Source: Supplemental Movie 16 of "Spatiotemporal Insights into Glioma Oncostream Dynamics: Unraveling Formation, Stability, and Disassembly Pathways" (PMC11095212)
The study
The authors culture mouse glioma cells on laminin-coated glass-bottom dishes as a model of oncostreams (bundles of aligned, spindle-like cells found in gliomas). They film the cells under different seeding densities and drug treatments and track their movement.

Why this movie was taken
It is part of the tests of Rho GTPase signalling. The cells are GFP+ NPA cells (NRAS G12V, p53 knockdown, ATRX knockdown) from a genetically engineered mouse tumour, treated with a Rho inhibitor (CT04, 2 µg/ml). Green is GFP in the glioma cells; there is no other marker. Single panel, confocal, 20X lens. The methods give one image every 5 min and a field of 425 × 425 µm (0.415 µm per pixel at the original 1024 × 1024 size); the listed duration is 16 h. No clock or scale bar is printed. When the drug was added relative to the first frame is not stated.

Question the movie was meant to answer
Does inhibiting Rho change how the glioma cells are organised and how they move, and if so, how?

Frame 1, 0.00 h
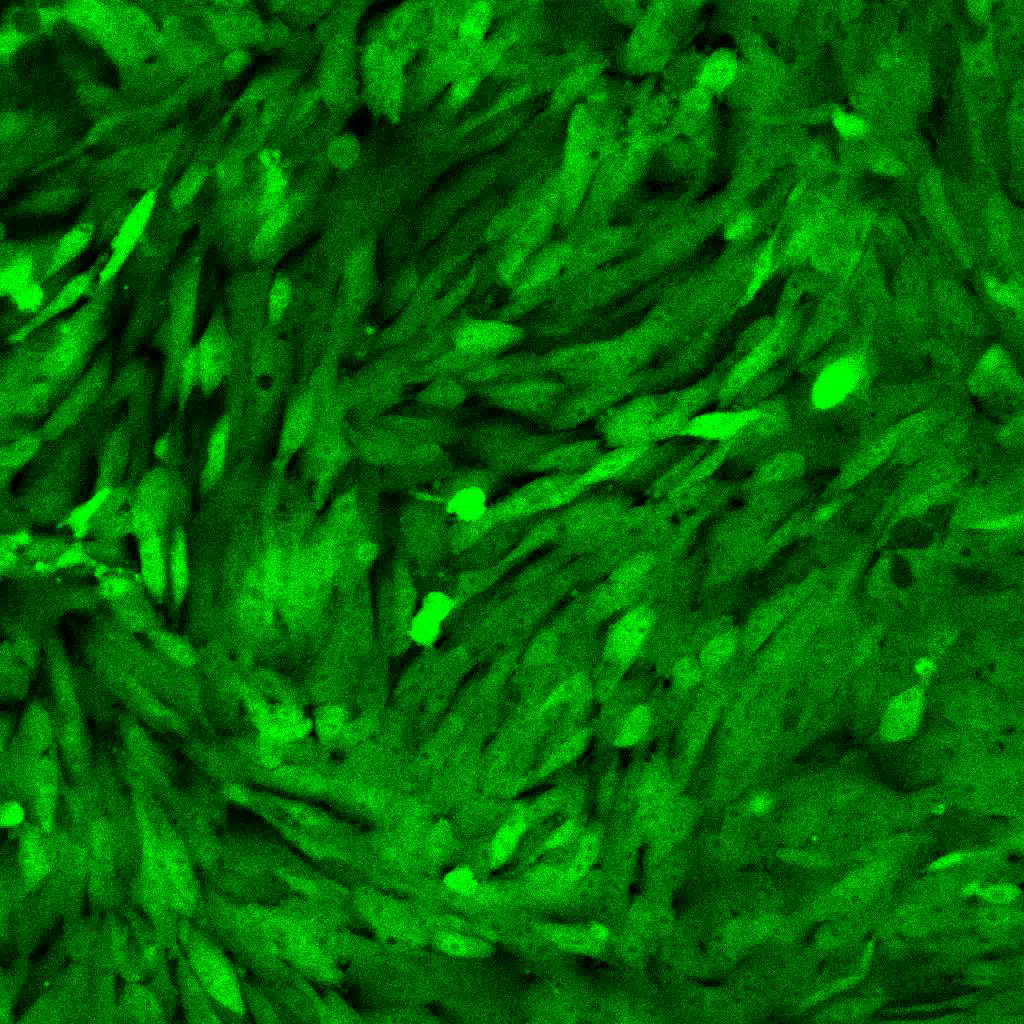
These mouse glioma cells have packed into a near-confluent sheet on laminin and are already organised into oncostream-like bundles. Most are spindle-shaped and lie parallel to their neighbours. A broad diagonal stream crosses the middle of the sheet, turning steeper on one flank, and meets a group aligned along the opposite diagonal, so order is local, with boundaries between domains. Flatter, broader cells sit among the spindles. GFP fills the cell bodies and reports no Rho activity; its brightness reflects expression and cell thickness. The few very bright, compact cells are probably rounded up, either dividing or dying, and the beaded fragments near one domain boundary suggest some death.

In other migrating cells, integrins grip laminin while Rac and Cdc42 drive protrusion. Rho, through ROCK and formins, builds actin bundles and activates myosin II, which matures adhesions and retracts the rear. Crowded elongated cells can also align simply by steric contact. CT04, a cell-permeable C3 transferase, inactivates RhoA, B and C, typically over hours. The experiment therefore asks whether alignment and collective movement need Rho-driven contractility. Lost contractility could leave long, unretracted tails and disordered movement, or crowding could preserve the streams. One frame shows no motion, and because drug timing is unstated, this may not be an untreated baseline.

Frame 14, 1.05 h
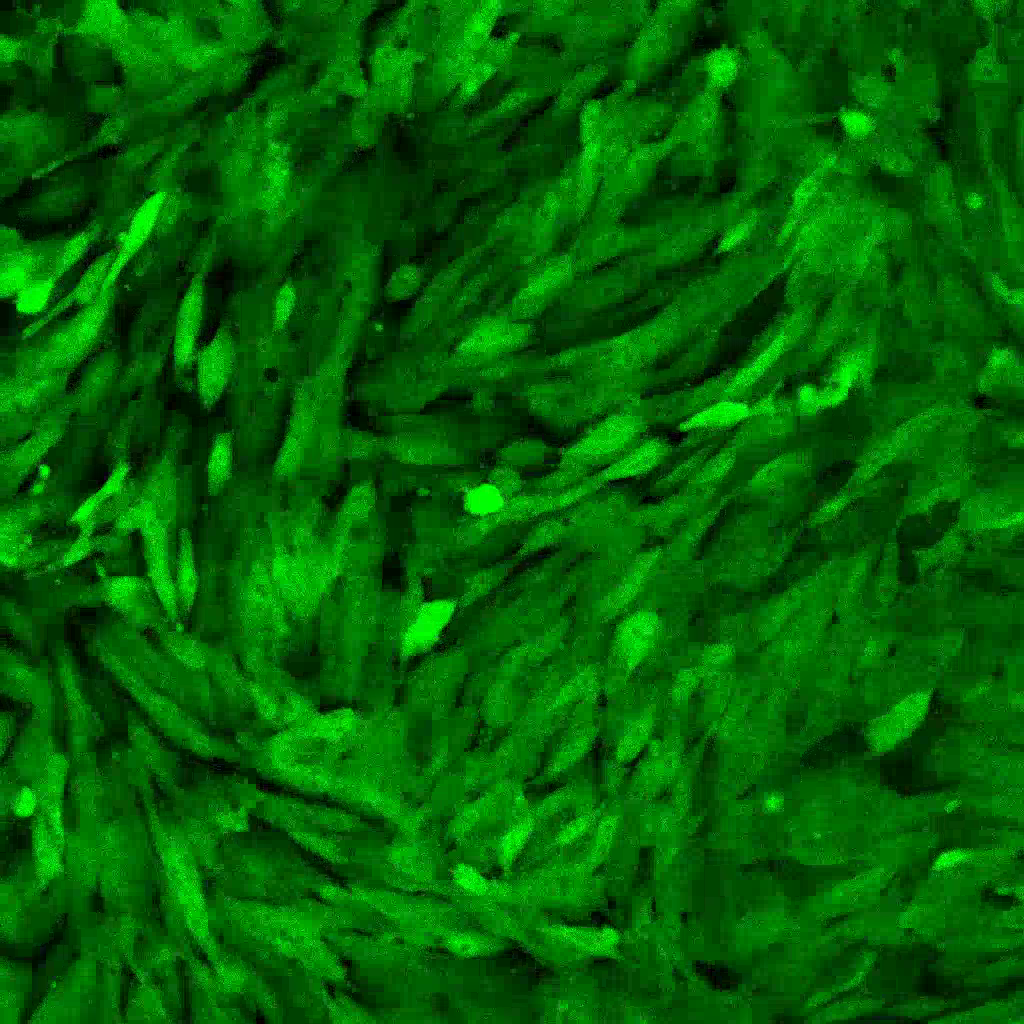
The glioma sheet keeps its oncostream architecture during this hour. The diagonal stream and the opposing group hold their directions, and most spindles shift only a few micrometres. About 3 µm of that is a shared sideways drift of the whole field rather than migration. Crowding and laminin adhesion probably hold cells in place. If CT04 is already present, alignment has not yet collapsed, but C3 usually needs hours to inactivate Rho, so this is not evidence that streams are Rho-independent.

Individual cells change more. The bright ovoid cell farther along the main stream stays smooth for most of the hour, then within about 10 minutes collapses into a lumpy, bent strand. Most of its GFP stays in place, so this is a sudden contraction or blebbing rather than lysis; early death and rounding are both possible. The lower of the two central bright cells becomes angular with pointed ends, re-spreading between its neighbours. The other central one stays round while its thin tail shortens and breaks up, leaving a bead. Some tail withdrawal therefore still occurs, though this does not measure Rho activity.

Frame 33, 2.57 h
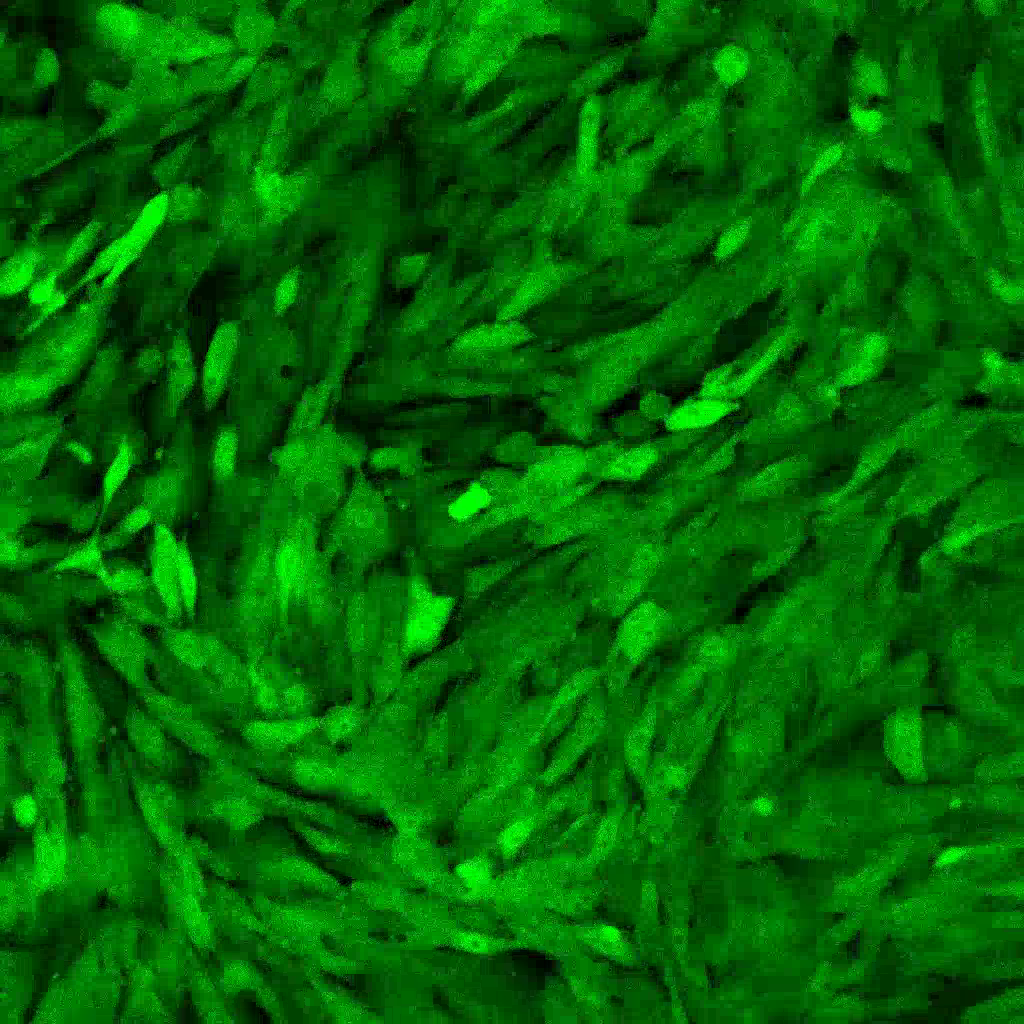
The sheet still keeps its streams, but spindles are now exchanging neighbours inside them. In the steep flank of the main stream, one spindle slides about 20 µm along the shared axis past its nearly stationary neighbour, too uneven for dish drift. Parallel packing probably guides cells along the axis, so bundles can persist while their members move.

Close by, an elongated cell advances a broad, ragged front, probably Rac-driven lamellipodial spreading. At the domain boundary, a spindle becomes compact but stays linked to a triangular cell by a thin strand. That could be delayed tail retraction from weakened Rho–myosin contractility, or ordinary adhesion; meanwhile, the hooked cell beside it shortens into a compact lens, so shape retraction is not abolished.

The collapsed cell on the main stream first recovers: by 1.29 h it is smooth and rounded again, joined by a narrow neck to a dimmer body behind it. It does not last. The rounded body dims from about 1.8 h and loses its bright outline between 2.17 and 2.25 h, leaving a faint patch with a dark spot beside the dimmer body, which remains. Loss of cytoplasm by a dying cell fits this best, although sudden flattening or leaving the focal plane could look similar. The dimmer body was present before the rounding, so the pair is probably two neighbours rather than daughters.

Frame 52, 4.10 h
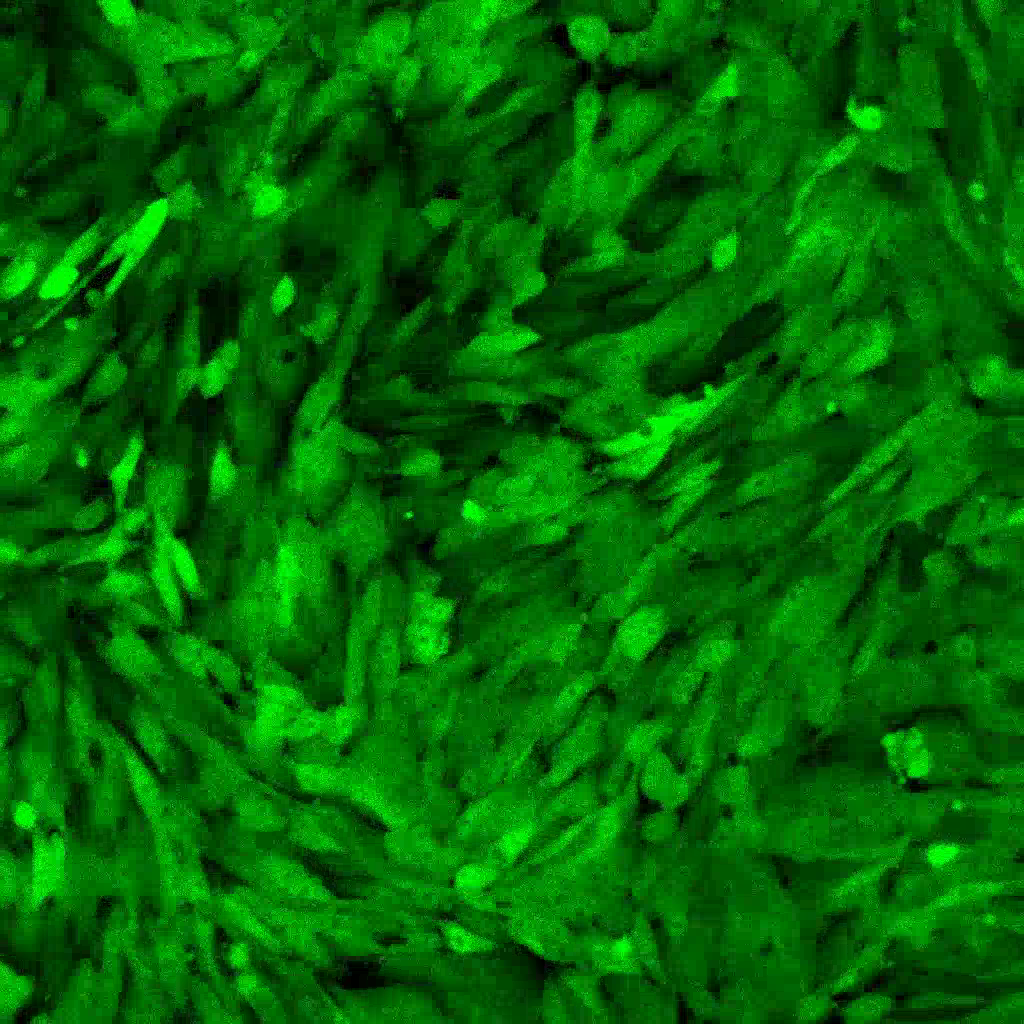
The glioma sheet keeps its stream directions while several members change shape quickly. Most of the initially ordered area still points within 20° of its starting axis, but neighbours within it are already less parallel: a local alignment index has fallen from about 0.41 to 0.35 since the start, with shorter, lobed cells among the spindles. Domain direction is therefore sturdier than local order.

In the main stream, a bright spindle behind the site of the lost ovoid cell overlaps a textured neighbour. At 2.57 h the two lie one above the other; by 3.06 h they share one outline with pointed ends, which broadens by 3.38 h and then stretches lengthwise with a knobbly upper margin. Cells sliding over each other probably explain most of this, with some protrusion at the margin. From about 3.9 h the outline carries a sharp dark spot 4–5 µm across, a vacuole or another structure that excludes GFP.

Elsewhere, a smooth, blocky cell in the sparser-looking flank abruptly becomes a lobed cluster between 3.94 and 4.10 h, probably blebbing. Blebs usually need myosin contractility; in apoptosis, caspase-cleaved ROCK1 can supply it (PMC8087448), so blebbing would not rule out CT04 action. Death is unproven here, since the ovoid cell rounded up after turning lumpy. The central compact cell shrinks to about half its length, consistent with fragmentation or leaving the focal plane. The angular cell below it turns lumpy with dark, vacuole-like spots.

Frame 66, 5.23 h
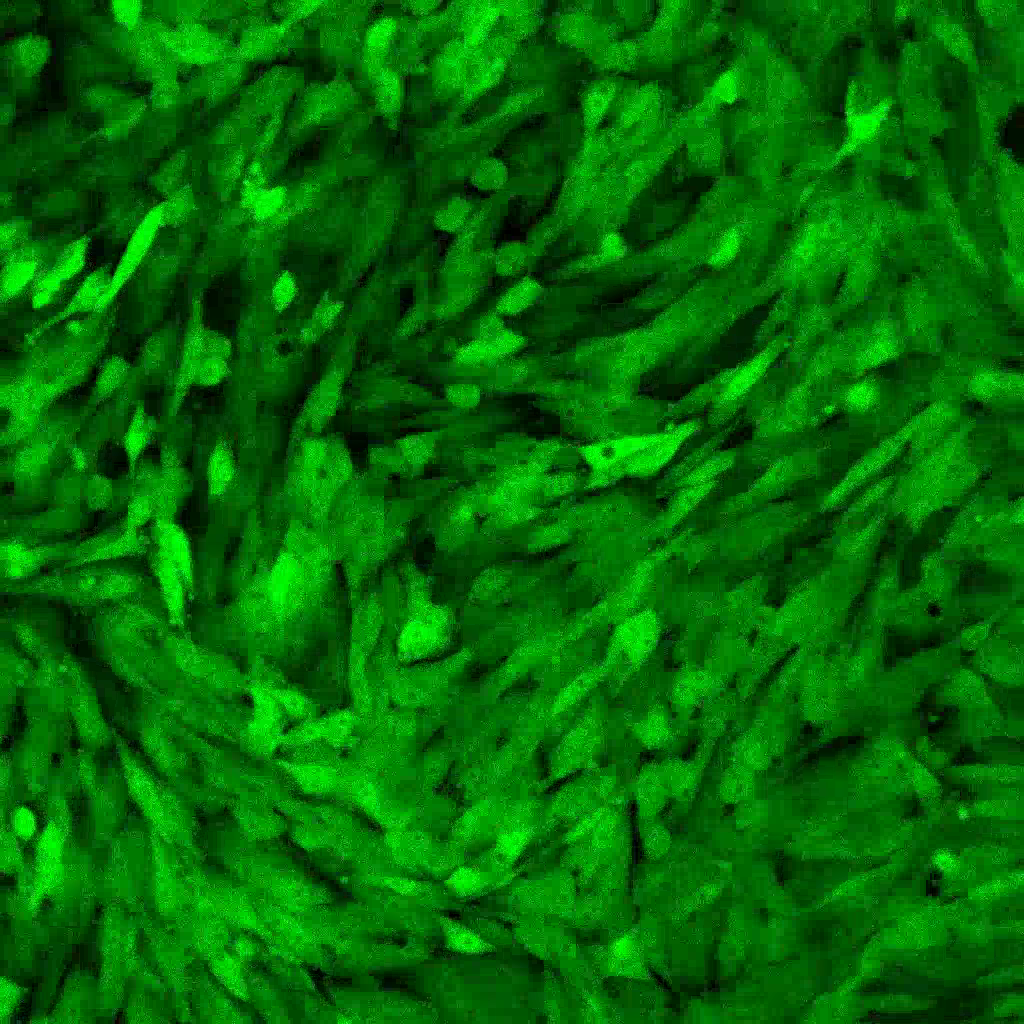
The glioma sheet keeps its streams while members separate, die and round up. The bright outline in the main stream resolves again: a cleft opens by 4.66 h, then a spindle moves away along the stream axis, leaving the spotted cell behind. The two were already distinct before they overlapped, so this is neighbours parting rather than daughters separating. The spotted cell in turn lies against a third, dimmer cell that was beneath it, and together they make the triangular outline seen at 5.23 h. Neighbours therefore join and leave along the axis within an hour or two.

In the sparser flank, the lobed cell breaks into fragments by about 4.5–4.8 h and its GFP is almost gone by 5.23 h, so death is now the best explanation. The central compact cell also dwindles to a small spot, probably another loss. The angular, spotted cell below it instead becomes smoother and more compact, so its lumpiness did not lead to fragmentation.

Several small, rounded cells appear near the upper centre. They may be losing adhesion, which weakened Rho signalling could favour, but division or movement into focus could explain them too.

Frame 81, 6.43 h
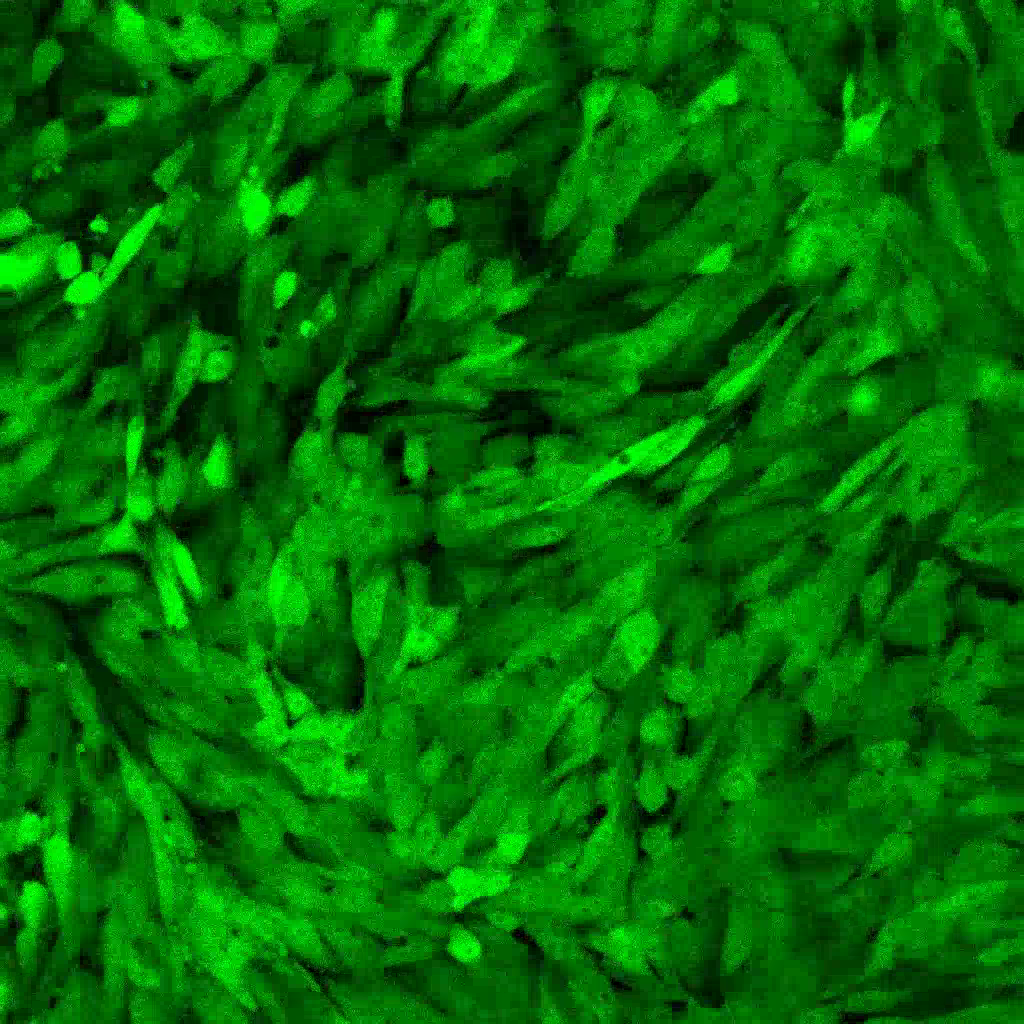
The glioma sheet keeps its streams while compact members line up along them. The triangular outline in the main stream shows two parts with a visible border, the spotted cell and a leaf-shaped neighbour. By about 6.0–6.3 h they lie end to end as one slender outline, and the partner that left earlier lies lengthwise ahead of them. Packed neighbours probably guide this alignment. The thin trailing end could reflect weak Rho–myosin retraction, but ordinary elongation looks the same.

At the domain boundary, a notched bright body opens into two parallel spindles, clearly separated by 6.43 h. Two spindles lay here side by side in the first hours, so these are overlapping neighbours sliding apart rather than daughters.

In the steep flank, neighbours of a long bright cell compact into smooth, rounded bodies by about 6.0 h, with a small fragment nearby, suggesting detachment and perhaps death. Near the upper centre, the rounded cells meet different fates. One stays smooth until 5.87 h, is a lobed crescent by 5.95 h and fades to a dim patch by 6.35 h, which suggests death. One merges into the outlines of its neighbours, probably re-spreading, and one stays compact.

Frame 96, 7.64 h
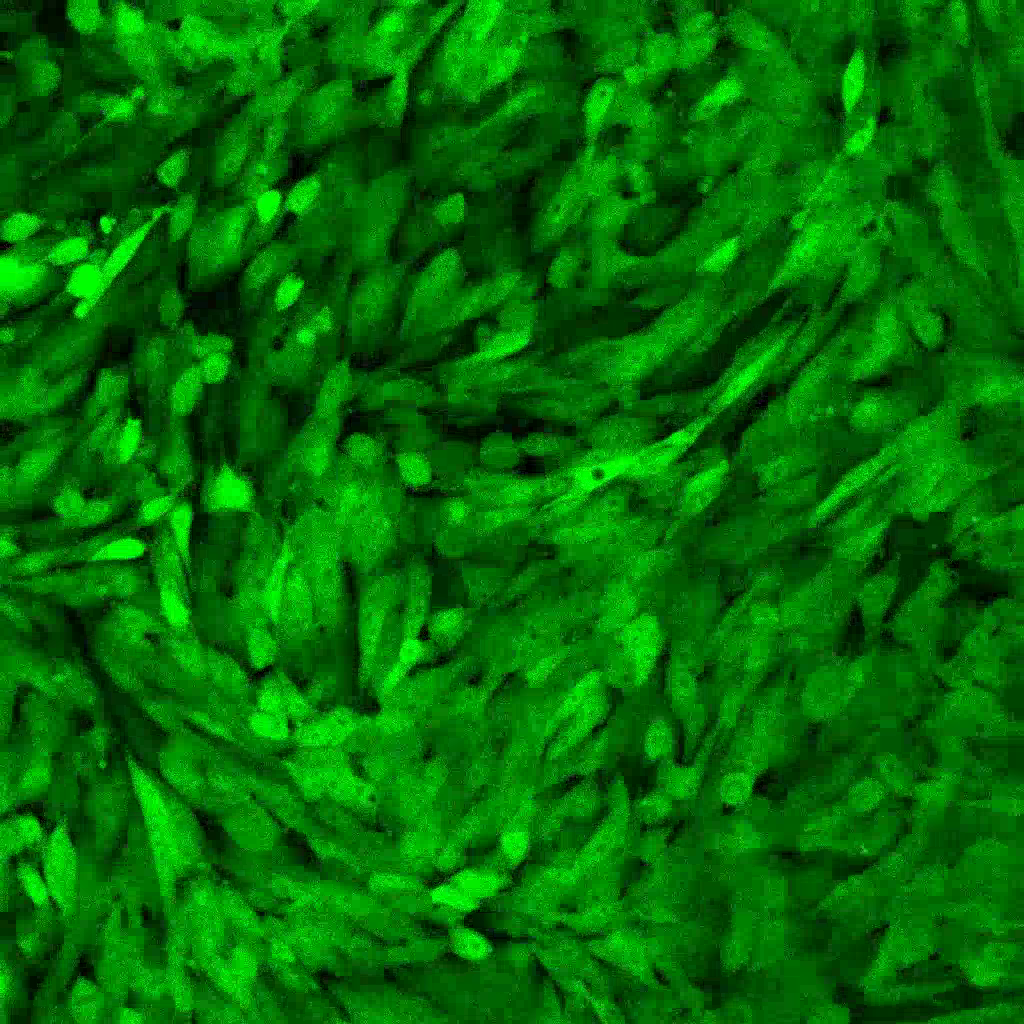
The glioma sheet still keeps its streams, and cells at the domain boundary rearrange along them. The two parallel spindles slide past each other by about 10–15 µm, ending nearly end to end, so neighbours may guide cell movement without fixing partnerships.

Retraction clearly continues beside them. The spindle linked by a strand to the triangular cell loses that link by about 7.1 h and becomes a compact drop, while the triangular cell draws in its corners to form a lens. Residual Rho–myosin activity could drive this, but adhesion loss under tension is also possible; the link's long persistence alone was weak evidence for Rho inhibition.

In the main stream, the spotted cell's bulk shifts backward by about 10 µm as the front of its shared outline thins toward its partner. The dark spot moves with the cell and stays 4–5 µm across, so it is a stable GFP-excluding structure, a vacuole or perhaps a nucleolus, rather than a swelling one.

In the steep flank, one rounded cell elongates again while another stays smooth and compact, weakening my suggestion that these cells were dying.

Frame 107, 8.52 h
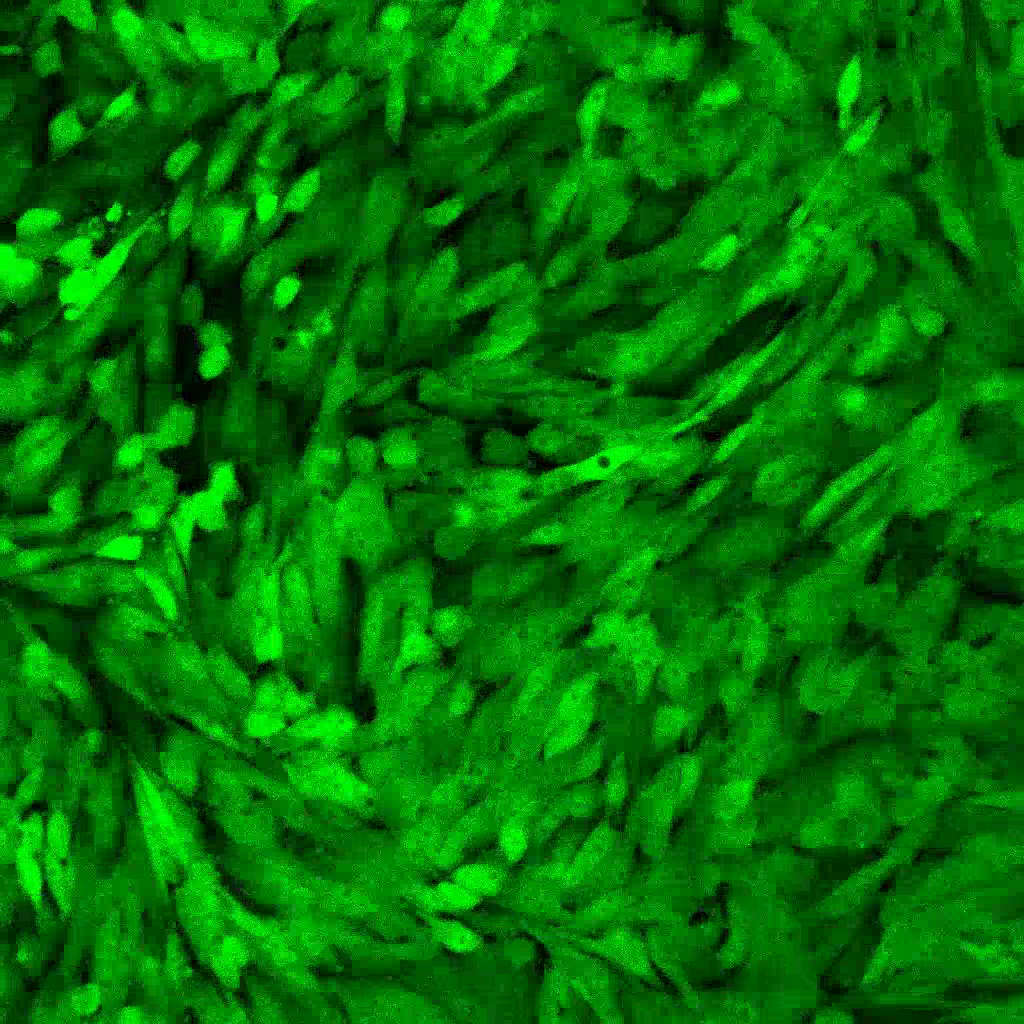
The glioma sheet keeps its streams, but cells near the domain boundary spread into new contacts and open a gap. A bright, dome-shaped cell extends a lobe towards the upper of the former paired spindles from about 7.96 h, then becomes angular. That spindle broadens at its near end while its tail tapers, and by 8.52 h their outlines touch or overlap. Rac-driven protrusion probably makes this contact; fusion cannot be inferred. Its former partner stays behind, reinforcing that partnerships are temporary.

Nearby, an elongated cell moves about 15 µm away from a compact neighbour and becomes blockier, leaving a dark space. Traction without strong cell–cell adhesion could open it, although dim or out-of-focus cells may lie there.

In the main stream, the spotted cell shortens its thin front into a compact spindle, so retraction still occurs. Farther along the sheet, a smooth ovoid cell becomes ragged by about 8.2 h, either re-spreading or blebbing. None of these changes isolates an effect of Rho inhibition.

